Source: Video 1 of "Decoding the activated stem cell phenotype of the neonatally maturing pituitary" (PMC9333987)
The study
The authors compare the anterior pituitary of newborn (postnatal day 7) and adult mice, using single-cell RNA sequencing, organoid cultures and treatments of living mice, to learn what regulates the gland's stem cells.

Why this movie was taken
It is part of the basic description of the organoid culture method. Anterior pituitaries from neonatal mice (C57BL/6 background) were dissociated, and the cells were seeded in drops of Matrigel mixed with serum-free medium (1000 cells per 5 µl drop, 96-well plate). This is the first culture after seeding (passage 0). ROCK inhibitor was added at seeding; the exact culture medium is not stated for this movie. Single brightfield panel from an IncuCyte S3, with no fluorescent marker, so grey levels do not report any molecule. One scan every 3 h; the printed clock (days, hours, minutes) runs from 0d 0h 0m to 12d 20h 25m. Scale bar 400 µm; field 1.75 x 1.29 mm.

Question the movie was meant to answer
What becomes of the seeded cells over the culture period, and if any larger structures appear, what do they come from?

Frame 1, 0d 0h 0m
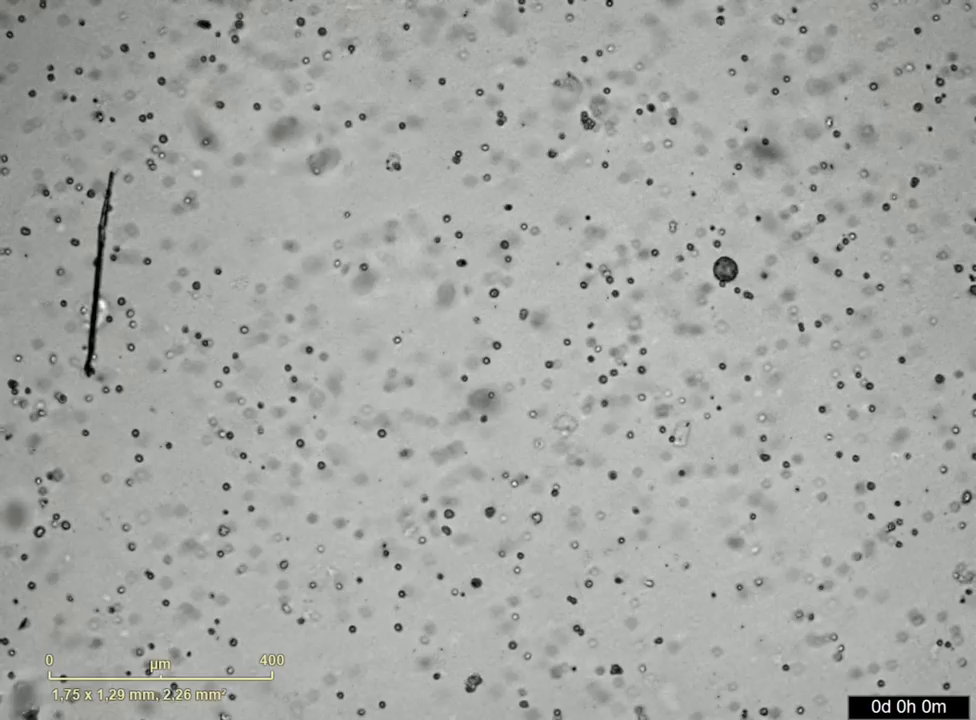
The neonatal anterior pituitary is still growing, and its dissociated cells are a mixture: hormone-producing endocrine cells (the majority), SOX2-positive stem cells, and endothelial, mesenchymal and blood cells. In the gland, the stem cells are epithelial; they line the remnant cleft and form clusters in the parenchyma. Dispersal strips away their neighbours and basement membrane. Matrigel gives back laminin and collagen IV, while ROCK inhibitor restrains the actomyosin contraction that kills freshly detached epithelial cells. From other work, pituitary organoids come from the SOX2-positive cells, whereas endocrine cells divide little in such culture. The experiment asks which seeded cells survive and proliferate, and whether a structure grows from one cell or from cells that come together.

At seeding, the tissue has been reduced to hundreds of rounded, mostly separate cells, roughly 10–15 µm across, with no protrusions or epithelial organisation. Many are blurred because they lie at other depths in the gel. Dissociation is not complete: some cells sit in pairs or small clumps, so a later structure need not be clonal. One round body, about 40 µm wide, is already far larger than a single cell; it may be an undissociated cluster or not cellular at all. Without a marker, stem cells cannot be told from endocrine or dying cells.

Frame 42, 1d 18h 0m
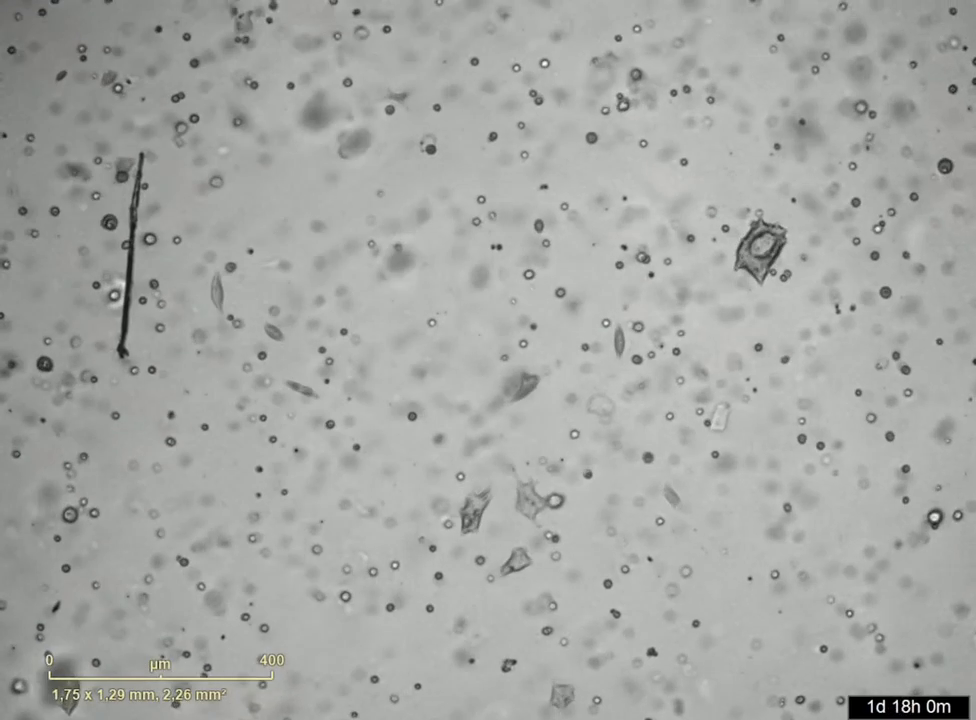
A small minority of the cells has engaged the gel and begun to grow, while most remain single, round and little changed. The 40 µm body is living and most likely an undissociated multicellular cluster, which settles the earlier doubt. A clear spot appears inside it within hours, it pushes out points by about 21 h, and by now it is an angular body roughly 110 µm long around a large pale cavity. That suggests a fluid-filled lumen, though brightfield cannot prove polarity. The points and concave edges probably reflect integrin adhesion and actomyosin pulling on the matrix.

Elsewhere, spindle-shaped and polygonal bodies, some about 60 µm long, have arisen where only round bodies about 10–20 µm wide lay. Most did so alone, but one polygon came from two neighbours: they stretch toward each other, seem to touch by about 12 h and look like one body by 1d 6h, so short-range joining already contributes. Two spindles round into compact ovals at 1d 6h and spread again, broader, by 1d 9h, which fits cell division. Stem cells resuming growth could make these bodies, but so could mesenchymal or endothelial cells. A few round bodies have also swelled to 25–30 µm. The largest structure had a head start and says nothing about clonality.

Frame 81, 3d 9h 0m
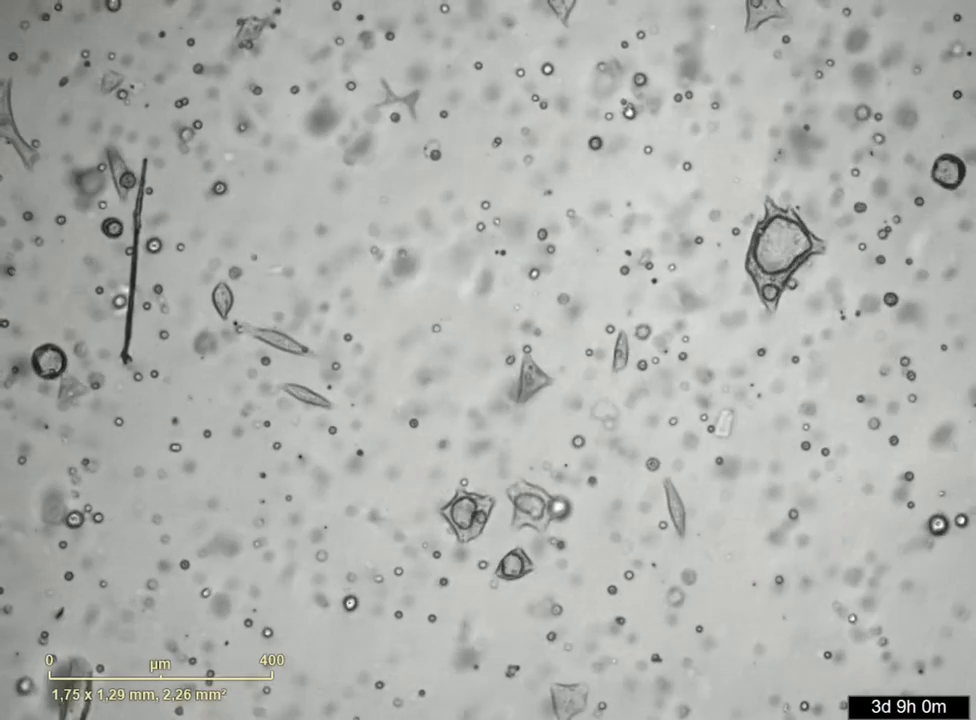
Several growing bodies are now becoming hollow, which makes an epithelial identity more likely for them. The large cluster's cavity widens from about 50–60 to 100 µm, mostly after 2d 12h, while its wall thins beside it and a second small cavity opens in one tip. Probably the cells pump ions and water into a sealed lumen, so its size overstates gain in cell number. Its points still pull on the gel.

The three neighbouring polygonal bodies also open cavities, in sequence. Two isolated round bodies, previously 25–30 µm, clear inside from about 2d 6h and become smooth cysts about 60 µm wide, without an angular stage. An angular shape is thus not required for hollowing. A third round body, touching one polygon but slightly out of its focal plane, swells beside it as a separate cyst. Most spindles only lengthen, some past 100 µm, and a branched body stays solid; these may be mesenchymal or endothelial, or not yet hollow.

After the joining of two founders on the first day, no further bodies visibly fuse, favouring growth in place, although clonality is unproven. Most seeded cells still do not grow.

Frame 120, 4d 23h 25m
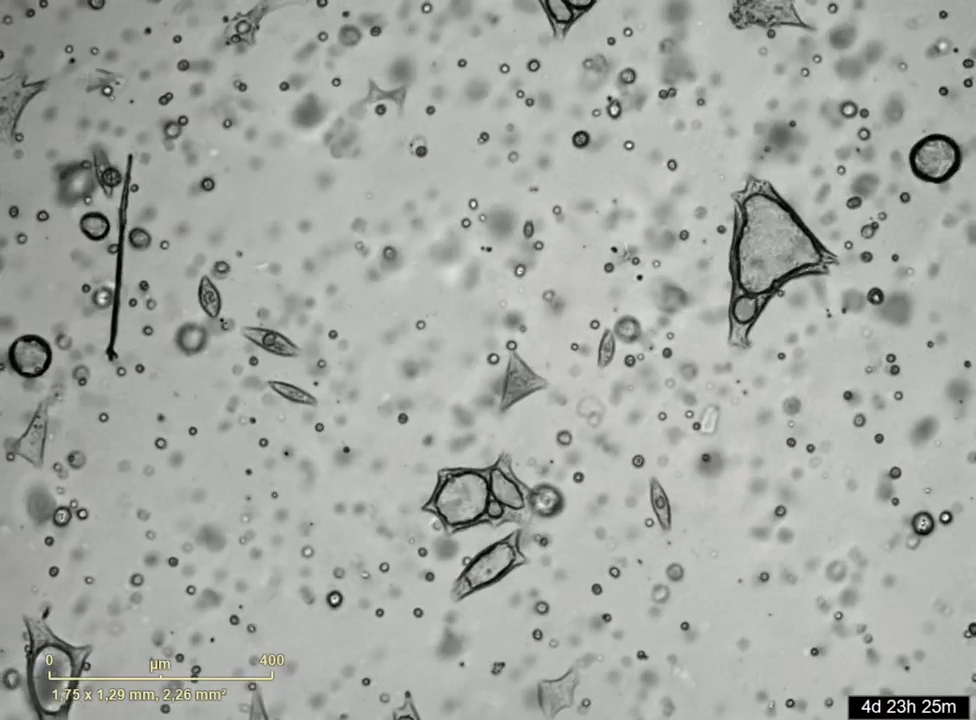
Hollow structures are now enlarging quickly, and two that were already hollow have joined, so fusion is not confined to the first day. The two polygonal neighbours, about 25–30 µm apart at 3d 9h, are bridged by 3d 15h and joined soon after. They now abut along a thin partition, with separate main cavities and a smaller one between them. Probably protrusions met and formed cell–cell adhesions without the lumens opening into each other. Both had hollowed first, so joining adds size here but did not start their hollowing. The round cyst touching the smaller partner stays a separate body.

The large cluster grows from about 200 to 300 µm, its main cavity reaching roughly 150 × 180 µm. The cavity becomes triangular toward the anchored points, suggesting that fluid pressure and matrix traction shape it together. The clearest smooth cyst widens from 60 to 90 µm yet stays round, as expected if pressure dominates.

Some spindles shorten, broaden and gain small internal clearings, making an epithelial identity plausible for these. Others remain solid, and most seeded cells still do not grow.

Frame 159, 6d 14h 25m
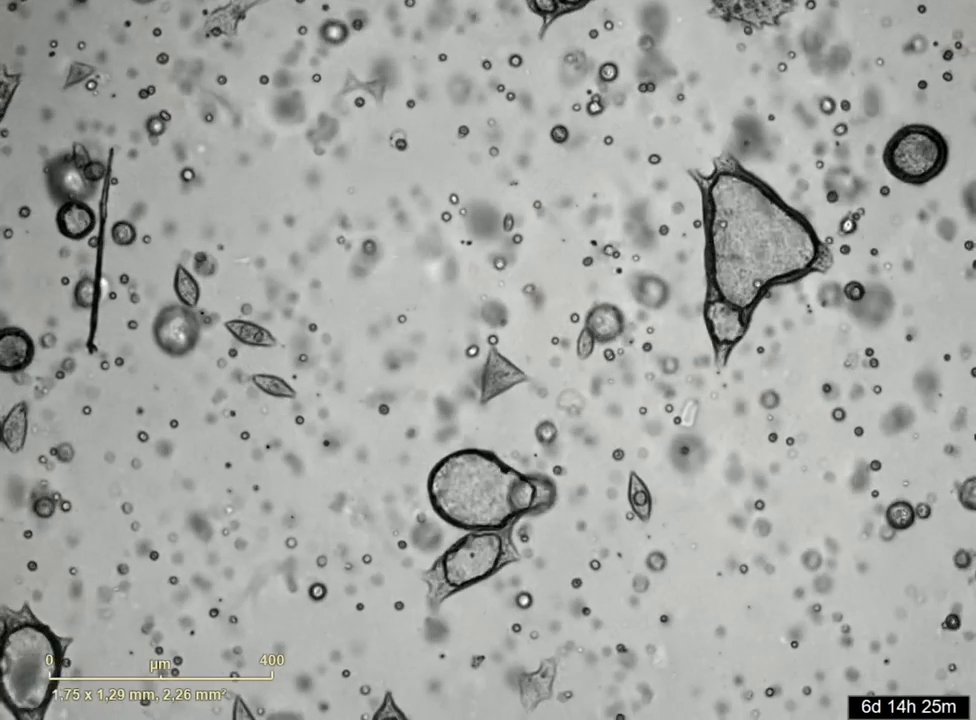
Hollow structures keep inflating, and an angular one has now become round, so the two shapes are better read as states of one process than as separate types. In the joined pair, the larger partner loses its points by about 5d 23h. The partition fades from 6d 2h and is gone by 6d 8h, leaving one cavity about 150 µm wide. This cavity reaches the smaller partner's far wall, so the lumens probably coalesced through the partition rather than one collapsing. In MDCK and pancreatic cysts, luminal pressure drives such fusion (PMC12238380). Rising fluid pressure and weaker matrix traction could explain the rounding. The ring now seen at the pair's far end is no remnant: it is the separate round cyst, overlapped in depth, with the pair's wall running across it. The third polygonal neighbour now touches the pair, but keeps its own cavity.

The large cluster's main cavity reaches about 190 × 240 µm while its side cavity remains separate, so contact between lumens does not guarantee merger. It stays anchored and triangular, though one tip has blunted.

Isolated round cysts also enlarge, one from about 45 to 70 µm, without visible fusion. Spindles grow little, and most seeded cells remain single.

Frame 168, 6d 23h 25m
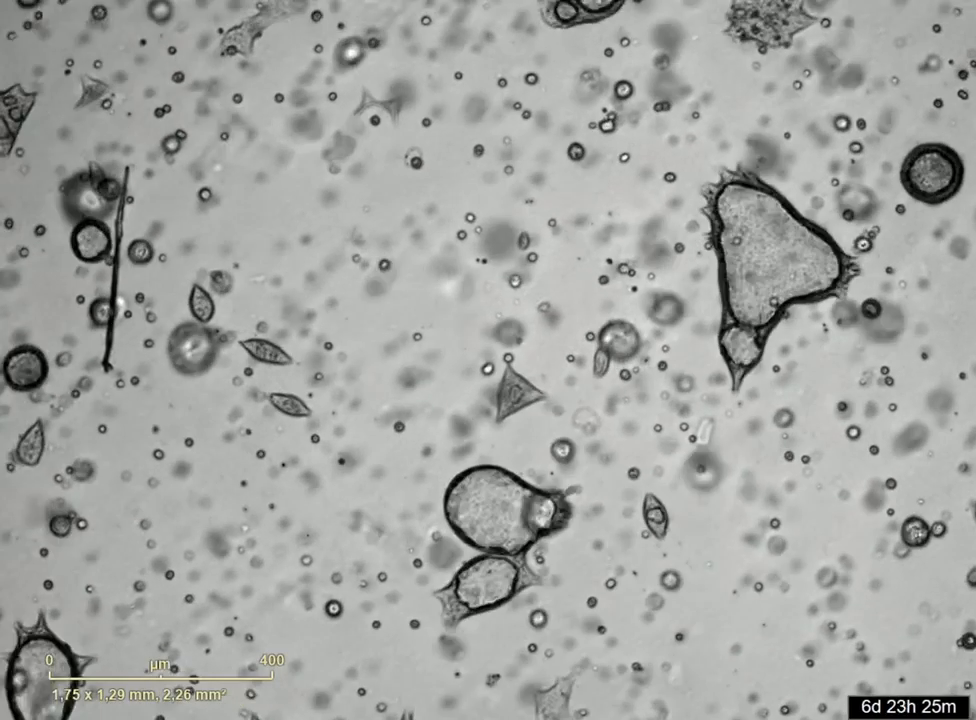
The wall of the large organoid is gripping the gel again while its lumen keeps filling. At 6d 14h it had only a few projections at its corners. By 6d 20h the upper corner and the blunted side tip carry several short spikes, and by 6d 23h spikes spread down the adjoining flank. Most are about 10–25 µm long, so they are probably actin-rich protrusions or single cells leaning out of the wall, though debris sticking to the surface is possible.

The main cavity meanwhile widens from about 190 × 240 to 225 × 260 µm, so inflation and protrusion proceed together. The last note's suggestion that traction weakens as cysts round up should be limited: blunting can reverse locally. The far end of the joined pair, where the separate round cyst overlaps it, also becomes ragged, while the pair's main cavity stays smooth.

The third neighbour's cavity rounds and broadens. The clearest smooth cyst barely grows and sends out nothing, so the protrusive response is not shared by all. Most single cells remain unchanged.

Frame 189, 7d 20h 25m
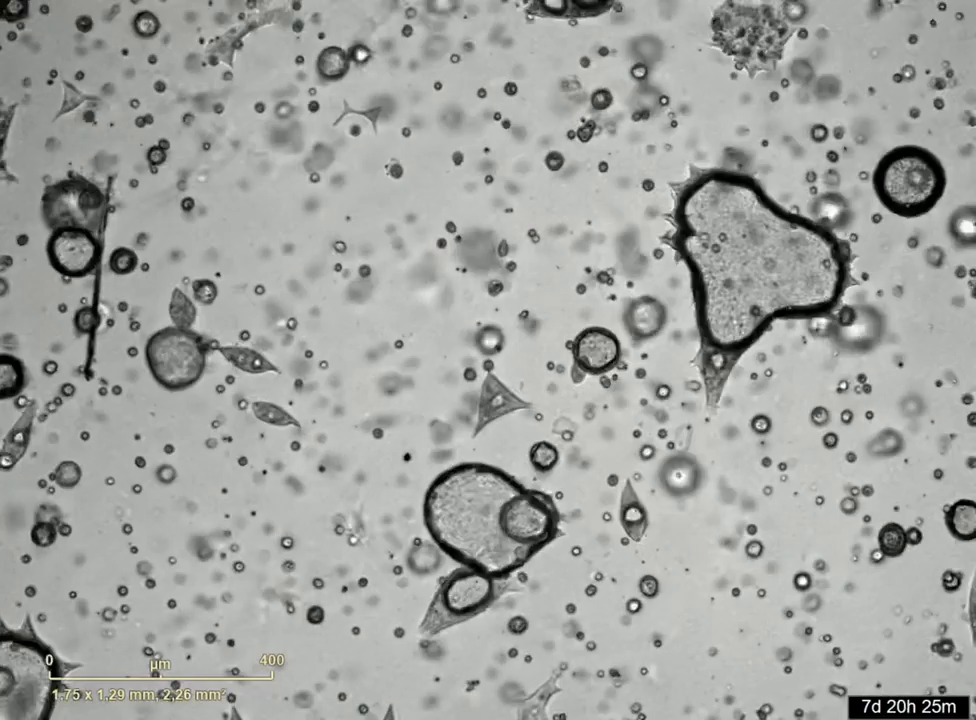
The large organoid is now losing its side cavity while its main lumen keeps filling. The side cavity stays about 70 µm wide until 7d 11h, shrinks sharply by 7d 14h and is a speck by 7d 20h, in a tip that still pulls on the gel. The fluid probably drained through a breach in the shared wall, since a small, strongly curved lumen tends to empty into a larger one, but leakage into the gel or resorption is possible. The earlier separation of these lumens was therefore only temporary. A 70 µm sphere holds very little, so continued secretion must explain most of the main cavity's growth to about 275 × 285 µm.

The third neighbour's cavity also shrinks, from about 115 to 80 µm long, while the pair it touches keeps growing without visible opening between them. The separate round cyst overlapping the pair's far end swells to roughly 85–90 µm and keeps an unbroken ring, so it inflates on its own. The darker, thicker walls at 7d 20h coincide with a focus change and are not evidence of growth. Most single cells still do not grow.

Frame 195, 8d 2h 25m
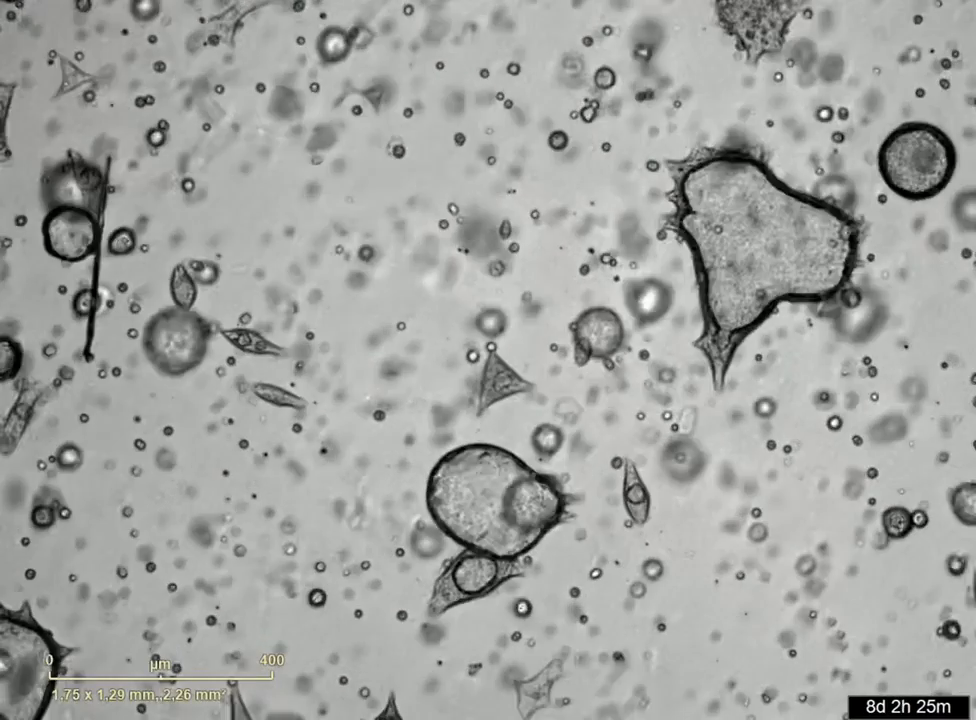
The large organoid keeps inflating while its wall keeps gripping the gel, and its side lumen has almost emptied. The speck left in the tip is smaller at 7d 23h. It cannot be made out at 8d 2h, but focus has shifted as well, so its complete loss is not shown. Compared with 7d 17h, in similar focus, the emptied tip has become a slender, forked process with a side spike, as expected if cells no longer held apart by fluid are drawn together by actomyosin while still attached to the matrix. The main cavity widens by about 5% to roughly 295 × 300 µm, so secretion probably continues.

The upper corner and opposite flank bristle with more spikes, and the ragged far end of the joined pair carries clearer ones, though sharper focus accounts for some of this. The walls look thin again, confirming that their earlier thickening was optical.

The smooth cyst beside the large organoid widens from about 125 to 135 µm without spikes, so inflation does not require visible protrusions. The third neighbour's cavity has stopped shrinking, at about 80 µm. Most single cells remain unchanged.

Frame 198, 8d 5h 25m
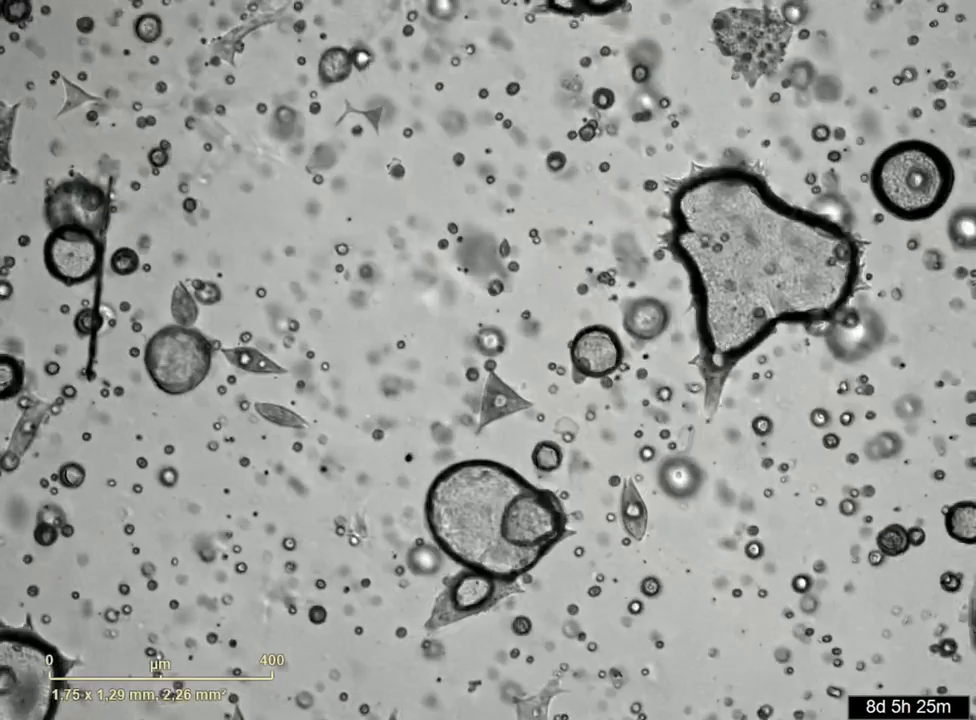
The organoids change little in form over these 3 h, but nothing shows that inflation has stopped. The large organoid keeps its triangular outline around a main cavity of about 300 µm. Followed along the middle of its wall, its mean diameter gains about 2%, similar to the pace of the preceding hours; this single step is within error, because walls look much thicker only through a focus shift. Continued secretion into the lumen is the simplest reading.

The spikes on its upper corner and opposite flank persist despite the focus change, which favours stable cellular protrusions over loose debris. The emptied tip remains drawn out into the matrix, and a clear spot about 10–15 µm wide shows at its base, probably the last remnant of the side lumen.

The smooth cyst overlapping the joined pair's far end has a sharp, unbroken outline, as expected for a separate body. The triangular body between the organoids shows a small central clearing, possibly an early lumen. Most single cells remain unchanged.

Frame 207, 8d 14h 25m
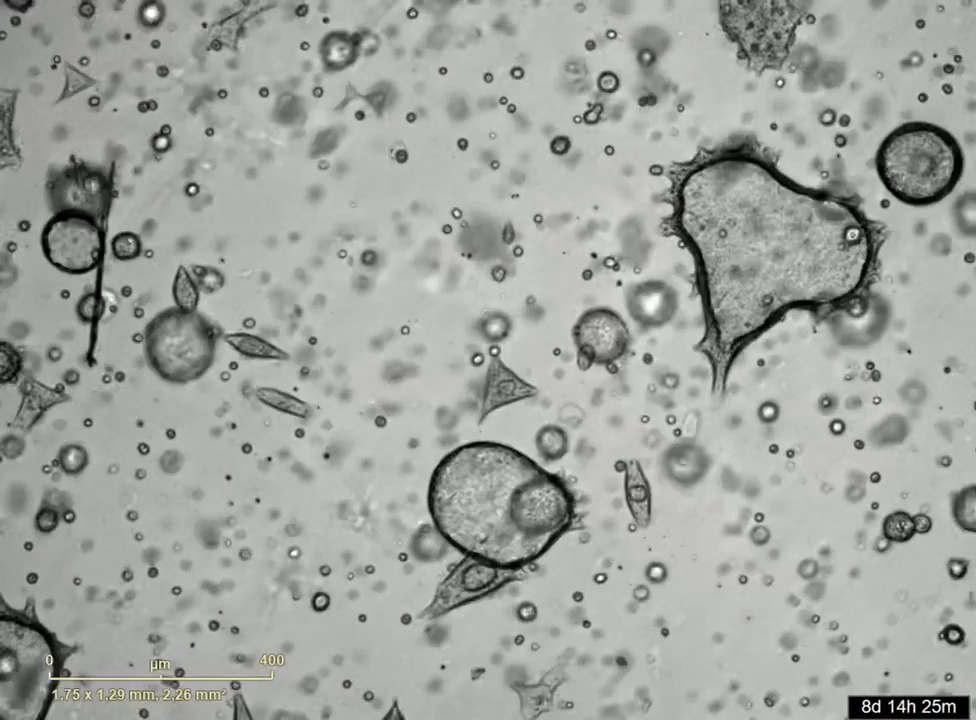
The large organoid is still inflating while its wall reaches further into the gel. With focus alternating between scans, only matched views can be compared. In the sharper ones, at 8d 8h and 8d 14h, its cavity widens from about 310 to 330 µm, probably through continued fluid secretion. Over the same period the fringes on the upper corner and outer flank become denser and longer, and more short spikes line the side wall. This spread fits epithelial protrusions gripping the matrix, although single cells leaving the wall remain possible.

The clear spot at the base of the emptied tip is no longer separate at 8d 11h, in the same focus that showed it at 8d 5h. The remnant has probably opened into the main lumen or closed.

The smooth cyst overlapping the joined pair's end stays distinct while the pair itself widens, supporting two separate bodies. The third neighbour's cavity looks slightly narrower, so its shrinkage may not have stopped. The triangular body keeps its central clearing, strengthening the case for a lumen. Most single cells remain unchanged.

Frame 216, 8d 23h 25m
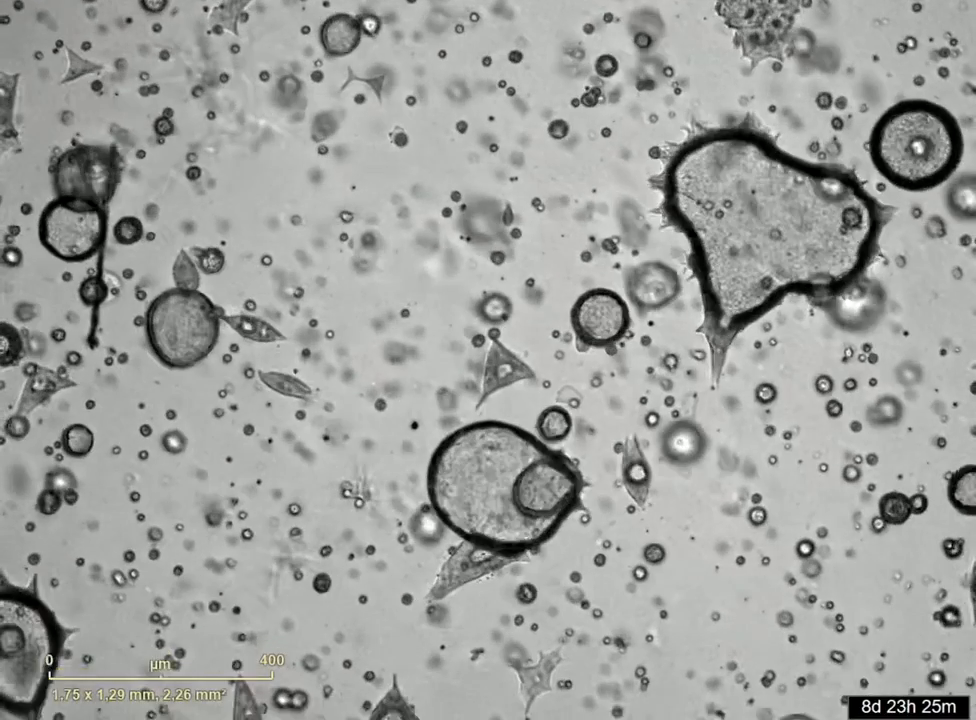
The organoids keep inflating at a steady pace over these 9 h, while the third neighbour keeps losing fluid. From 8d 17h, when focus is more nearly matched, the large organoid's mean diameter gains about 3%, the joined pair's about 4% and the neighbouring smooth cyst's 5–7%. Gains in three separate structures suggest continued secretion rather than a focus effect. The large organoid's spikes and drawn-out tip persist; their thinner appearance coincides with the thicker, defocused wall and does not show retraction.

The third neighbour's cavity narrows from roughly 60 µm to a small slit, so the apparent halt at 8d 2h was a pause. Slow leakage or resorption would fit, but a focus shift exaggerates the change. The smooth cyst overlapping the joined pair's end keeps a sharp boundary, so it remains a separate, sealed structure.

A bright pocket at the base of the large organoid's tip seems continuous with the main lumen, favouring opening over closure of the old remnant. The triangular body and a nearby spindle keep central clearings in this different focus, strengthening the case for small lumens. Most single cells remain unchanged.

